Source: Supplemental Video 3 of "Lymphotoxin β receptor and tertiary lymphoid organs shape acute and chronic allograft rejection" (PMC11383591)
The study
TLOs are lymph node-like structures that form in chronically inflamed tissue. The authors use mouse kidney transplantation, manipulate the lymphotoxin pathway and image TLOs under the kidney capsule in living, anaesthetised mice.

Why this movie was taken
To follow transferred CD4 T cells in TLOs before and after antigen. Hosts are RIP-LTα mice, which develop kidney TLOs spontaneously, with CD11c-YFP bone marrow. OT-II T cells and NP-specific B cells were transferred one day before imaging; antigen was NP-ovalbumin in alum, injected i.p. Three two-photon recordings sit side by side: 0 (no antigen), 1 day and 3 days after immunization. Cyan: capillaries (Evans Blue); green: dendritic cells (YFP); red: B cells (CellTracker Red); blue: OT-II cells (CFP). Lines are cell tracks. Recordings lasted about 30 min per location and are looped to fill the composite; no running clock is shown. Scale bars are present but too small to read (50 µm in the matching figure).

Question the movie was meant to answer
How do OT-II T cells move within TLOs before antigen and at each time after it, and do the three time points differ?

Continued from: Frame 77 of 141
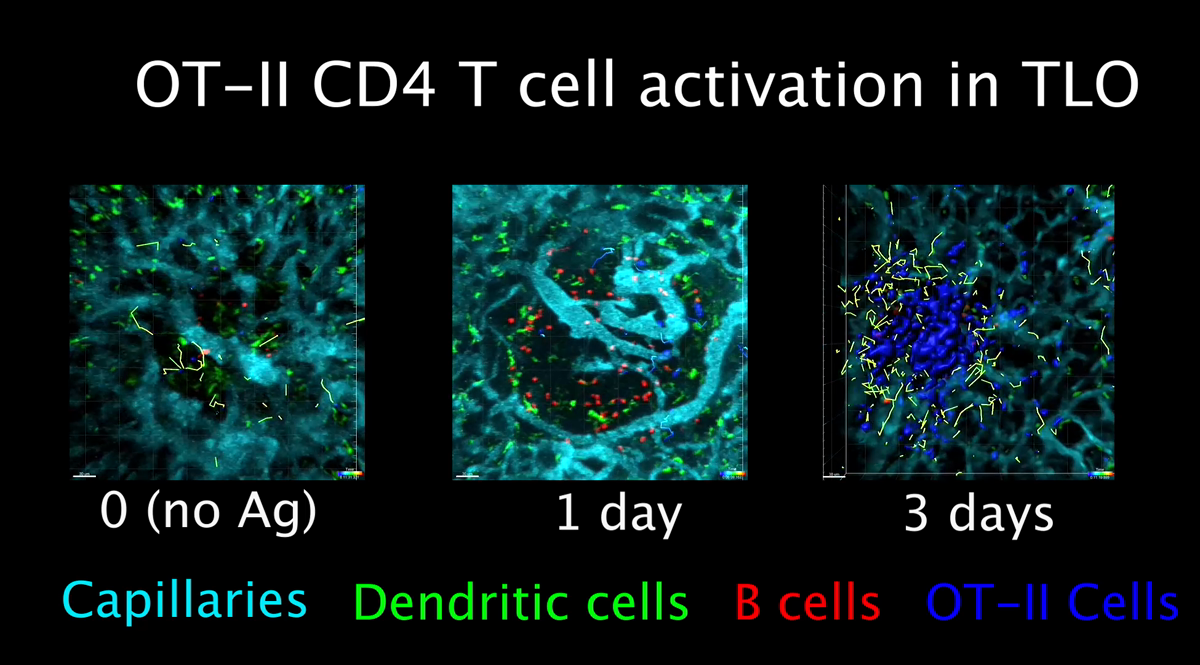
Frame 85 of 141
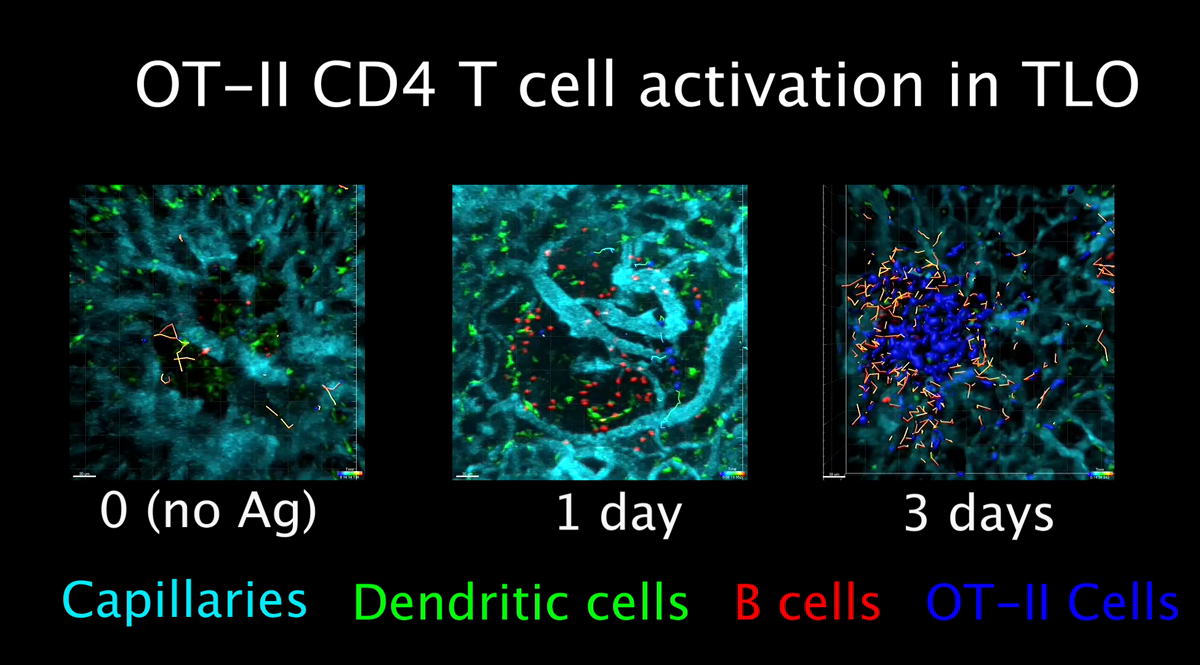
At day 3, OT-II cells keep milling around a stable aggregate. Their kinked paths multiply along one flank and the lower fringe, pointing in many directions. The core shows few, but solid OT-II bodies still cover it. A B cell at the lower border stays put, so the tissue is steady and the nearby paths reflect crawling; the unchanging OT-II-labelled object above the cluster says little about T-cell arrest. OT-II signal on the flank dips briefly and returns just as the vessels brighten for a single frame, supporting a momentary depth change over departure.

Without antigen, few tracked OT-II cells remain, but one folds back sharply within the dendritic cell-rich gap, as a cell rescanning its niche would.

At day 1, an OT-II cell draws a short path below the vessel bend, while others beside the bend barely shift: still mixed behaviour, not uniform arrest.

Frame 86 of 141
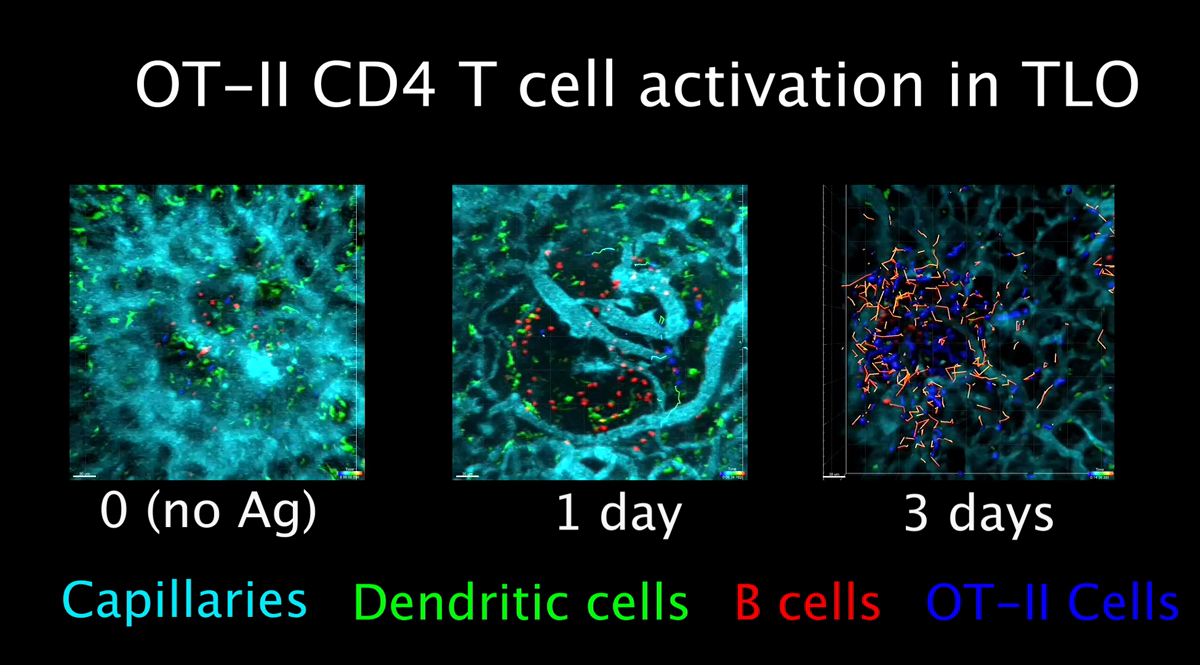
No new step in the response occurs here: the no-antigen recording restarts again, so its cleared tracks are not a halt. With its two ends side by side, about five OT-II cells start in the dendritic cell-rich gap beside the bright B cell. At the end, few labelled OT-II cells are visible there, although folded and curved paths show that cells were still crawling in and around it. The tracks support continued scanning, not retention of the same cells. B cells and dendritic cells were also fainter at the end, so lost detection is likelier than OT-II exit.

At day 3, the solid OT-II bodies drop out of the core at the same loop point as before, while vessels barely change. This is a replay of lost rendering, not a second dispersal. Kinked paths fill the flank and rim and, now uncovered, much of the core except a central patch, with B cells among them. Local milling therefore extends into the aggregate and is not confined to its edge. Day 1 barely changes.

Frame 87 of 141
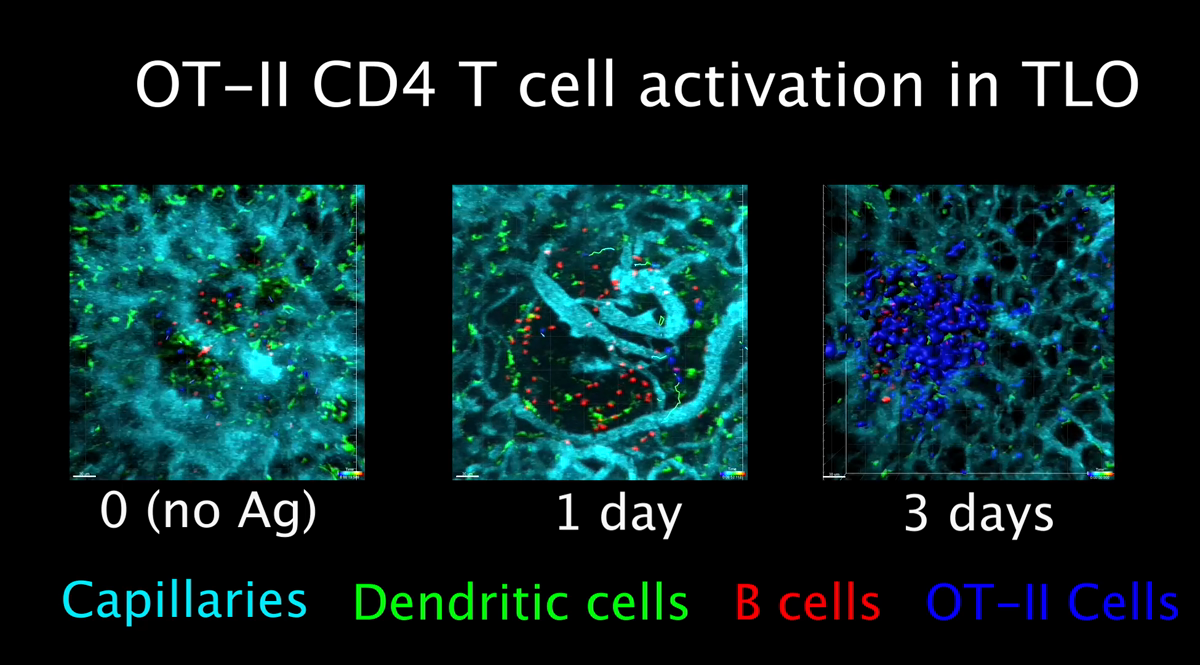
The day 3 OT-II aggregate has not regrown: its recording has restarted, and its readout drops from about 14.5 minutes to zero. Over that time the aggregate keeps its place, although kinked tracks filled its flank, rim and much of its core, which fits local milling. The border B cell and an OT-II cell between capillaries at the upper edge sit almost where they ended, so some cells probably stay put, though a quarter of an hour cannot show the hours-long contacts described in lymph nodes. The labelled object above the cluster is too fixed in shape to count as one of them.

With the cell bodies restored, dendritic cells lie among the core OT-II cells, close enough to present antigen, but contact is unresolved. Dendritic cells and vessels had faded gradually by the end, whereas the core emptied in one frame because its cell bodies were no longer drawn, so no exit need be invoked.

Without antigen, dendritic cells re-emerge in the gaps just after restart, as before; day 1 barely changes.

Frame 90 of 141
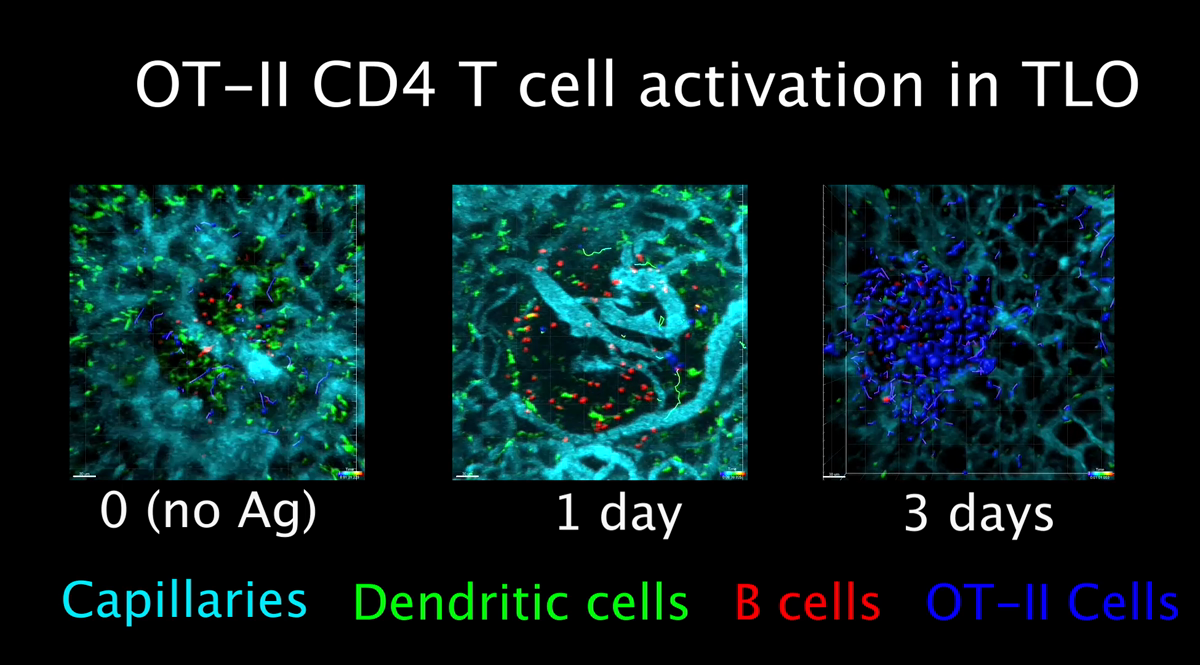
Before antigen, OT-II cells are searching the TLO quickly. Within about a minute of the restart (the faint readout reaches roughly 1:20), many cells have crossed a few cell lengths, in straight runs with occasional sharp turns, while nearby B cells barely move. That suits broad scanning of dendritic cells, with no sign of a stop signal; in lymph nodes, T cells average more than 10 µm/min (PMC4865483).

At day 3, the recording restarted almost in step and advances at a similar rate, which allows a rough comparison. Paths around the aggregate are mostly short and randomly directed, whereas some OT-II cells between distant capillaries make straighter runs. Local restraint is therefore possible, by antigen-presenting cells or crowding. Core cells seem to draw little, but solid bodies cover their paths. These opening minutes are a replay, not new evidence.

At day 1, the path beside the large vessel and the one in the upper gap lengthen only slightly, while changing vessel detail suggests a depth shift that could hide other OT-II cells.

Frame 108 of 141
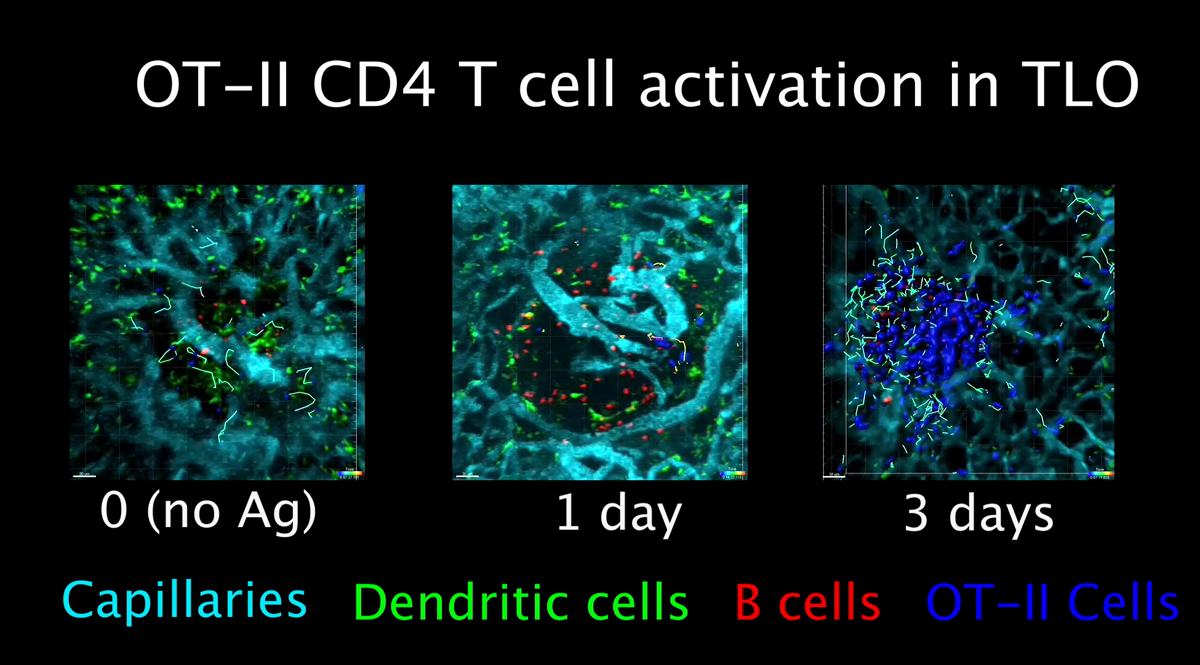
At day 3, OT-II cells keep crawling both in the cluster and outside it for about six minutes by the readout. On one flank and the lower fringe, paths multiply and kink in every direction; the opposite core shows few, but its solid OT-II bodies cover them. OT-II cells between capillaries at the upper edge first make longer arcs, then fold back. Sharing one clock, the exposed paths suggest shorter runs in the cluster than outside it, probably through antigen-presenting-cell contacts or crowding, although dense cells also give broken tracks. The border B cell hardly shifts, so the tissue is steady. This stretch replays earlier footage.

Without antigen, OT-II cells run, then zigzag and make U-turns around the gaps, so they are still searching; the later short paths are no proof of slowing, since day 3 paths shorten too.

At day 1, a few OT-II cells gather by the vessel bend, one path hooking around it: local crawling, not complete arrest.

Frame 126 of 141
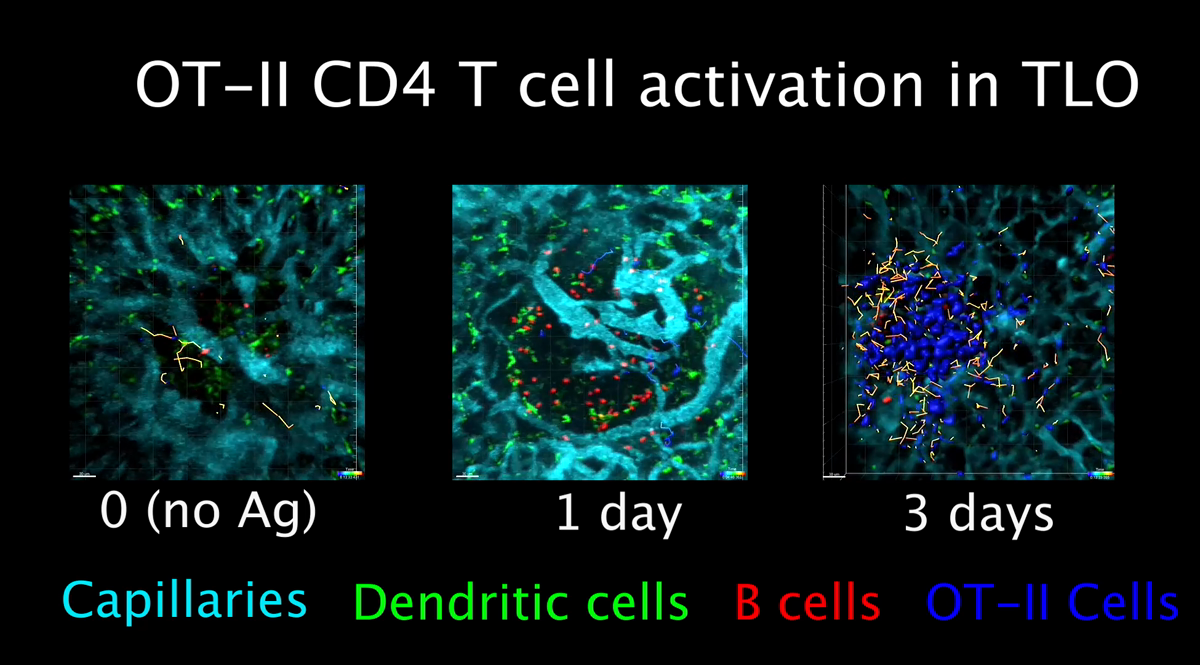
At day 1, the recording restarts early in this interval, clearing its tracks and setting its two ends together. The small OT-II group beside the vessel bend at the end is much less distinct at the start. Cells may have gathered there, perhaps around an antigen-presenting cell, but vessel detail also changes, so a depth shift is possible. One OT-II cell or pair on the outer side of the bend holds nearly the same place at both ends of the 15-minute loop, the best candidate for a held cell. After the restart, one OT-II cell curves several cell lengths through the upper B cell-lined gap and another path appears beside the outer large vessel. Behaviour is therefore mixed, without uniform arrest.

At day 3, OT-II paths keep kinking along the flank, rim and lower fringe. The border B cell holds its place, which still fits local milling; restraint inside the core cannot be judged while solid OT-II bodies cover it.

Without antigen, one cell runs far into the dendritic cell-rich gap, where paths then fold tightly, as scanning would produce. Tracked cells dwindle as dendritic cell signal fades, as in earlier loops.

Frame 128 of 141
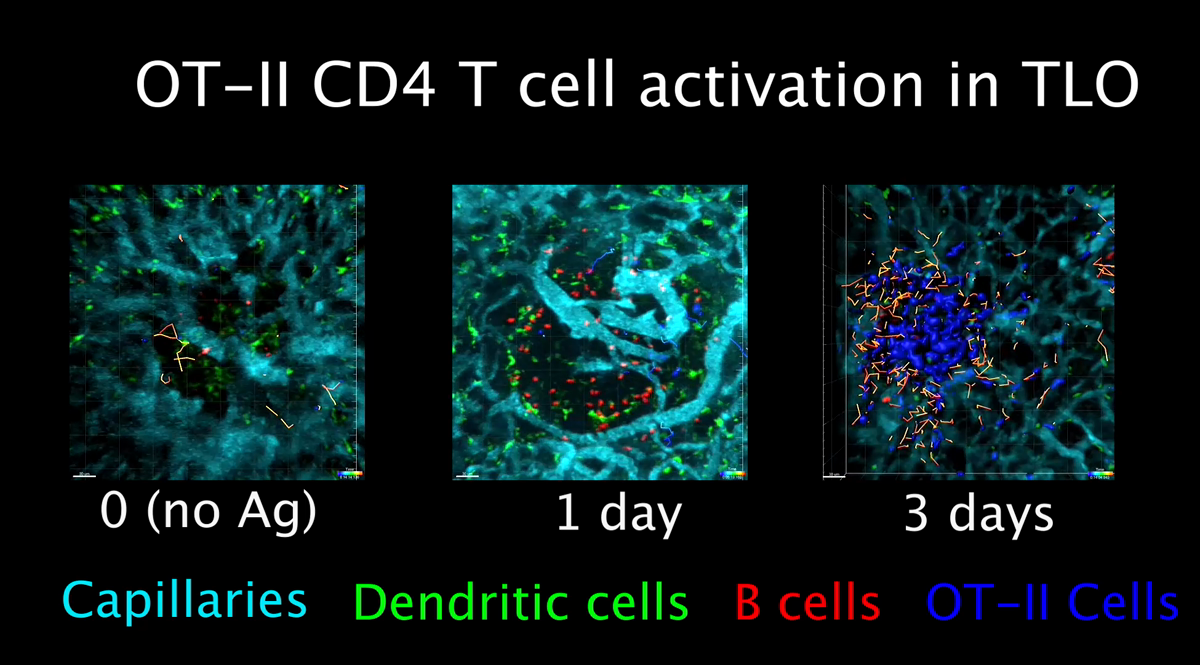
Without antigen, OT-II cells are still searching at the end of this loop. In about 40 seconds by the readout, a path that ran into the dendritic cell-rich gap has folded into a tight loop at the gap's edge, and another cell near the far side makes a sharp V. Such turning suits a cell rescanning its surroundings with no stop signal, although few cells remain tracked.

At day 3, the core of the aggregate shows small gaps between OT-II cells, while its outline and the border B cell stay put. The solid bodies are redrawn from frame to frame as cells move or merge, so such gaps may mean cells shifting past each other or only a change in how they are outlined. No outward paths appear, so this is no sign of exit. Kinked paths still crowd the flank and lower fringe.

At day 1, the curved path in the upper gap barely extends, and OT-II signal near the vessel bend fades along with a small vessel, which favours a depth shift over departure.

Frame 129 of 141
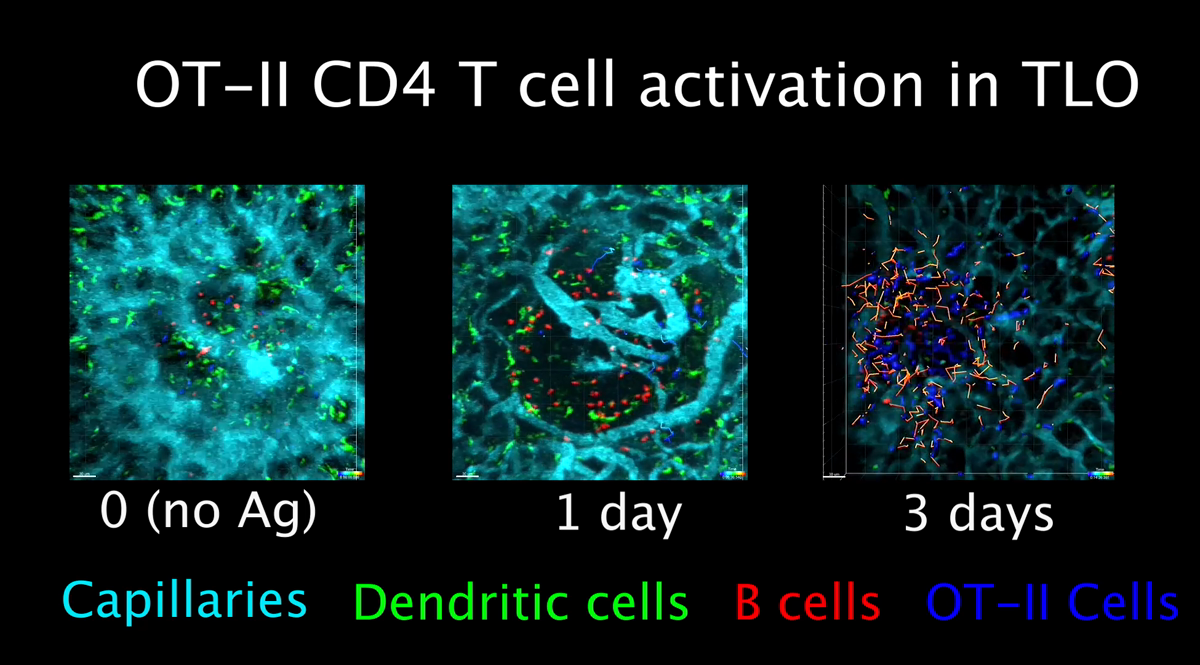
No new step in the OT-II response occurs here. The no-antigen recording restarts, so its cleared tracks are not arrest. At the restored start, several OT-II cells lie in the dendritic cell-rich gap beside the bright B cell, while most B cells cluster in the neighbouring gap with only one or two OT-II cells. This may be a loose T/B zoning like that of a lymph node, where CCL19/21 and CXCL13 keep the two apart, but the cells are too few to establish it.

At day 3, the solid OT-II bodies vanish from the core at the same loop point as before, exposing separate OT-II cells, some B cells and kinked paths they had covered. Vessels hardly change, so neither cells nor focus moved; only the drawing of the cells was lost. Paths now appear in the upper core as well as on the flank, so cells inside were crawling until now, though a central patch draws few. No outward paths suggest exit. Day 1 barely changes.

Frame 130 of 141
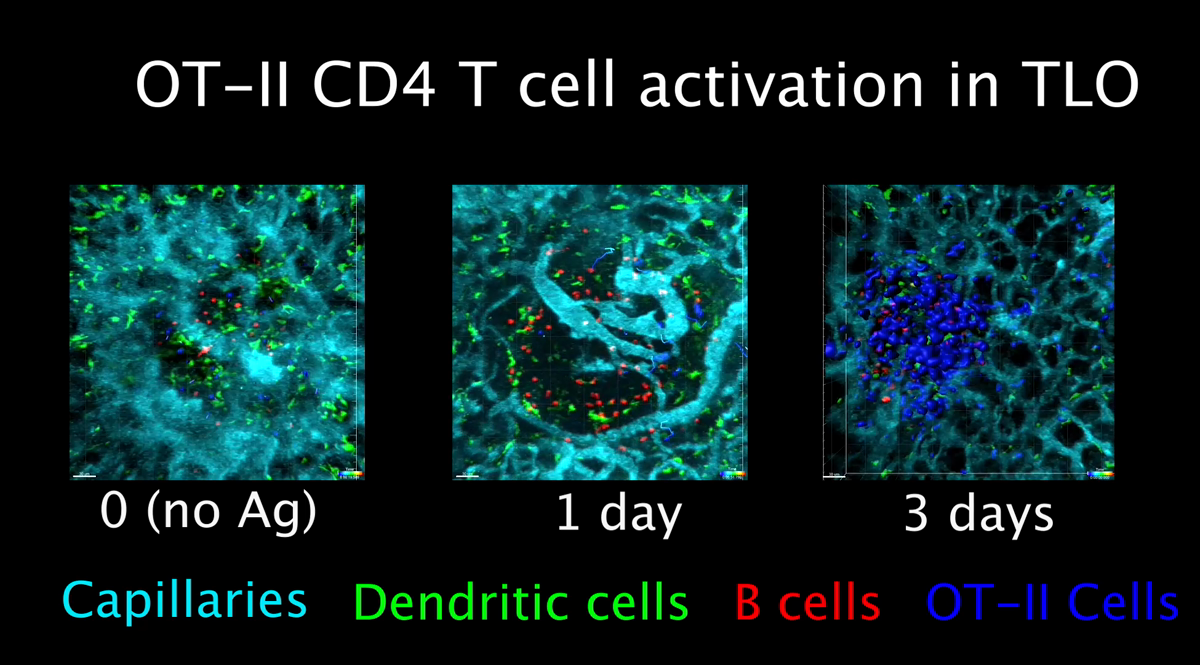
The day 3 OT-II aggregate is restored only because its recording restarts. The readout falls from about 14.5 minutes to zero, so this is neither regrowth nor arrest. Across the loop, the cluster and the border B cell keep their places, and OT-II signal also sits beside the same capillary near the core at both ends. Kinked paths ended around these fixed points and inside the cluster, so the cells mill within a stable structure.

With the tracks cleared, B cells show mostly along the flank and lower border, while the densest OT-II cells lie to the other side with interspersed dendritic cells. The offset is partial, since solid OT-II bodies hide B cells and some B cells lie inside the core. In lymph nodes, antigen-activated B cells move to the T/B border to meet helper T cells (PMC8350505). A similar arrangement is possible here, but T-B contacts are unresolved.

Without antigen and at day 1, OT-II cells barely change.

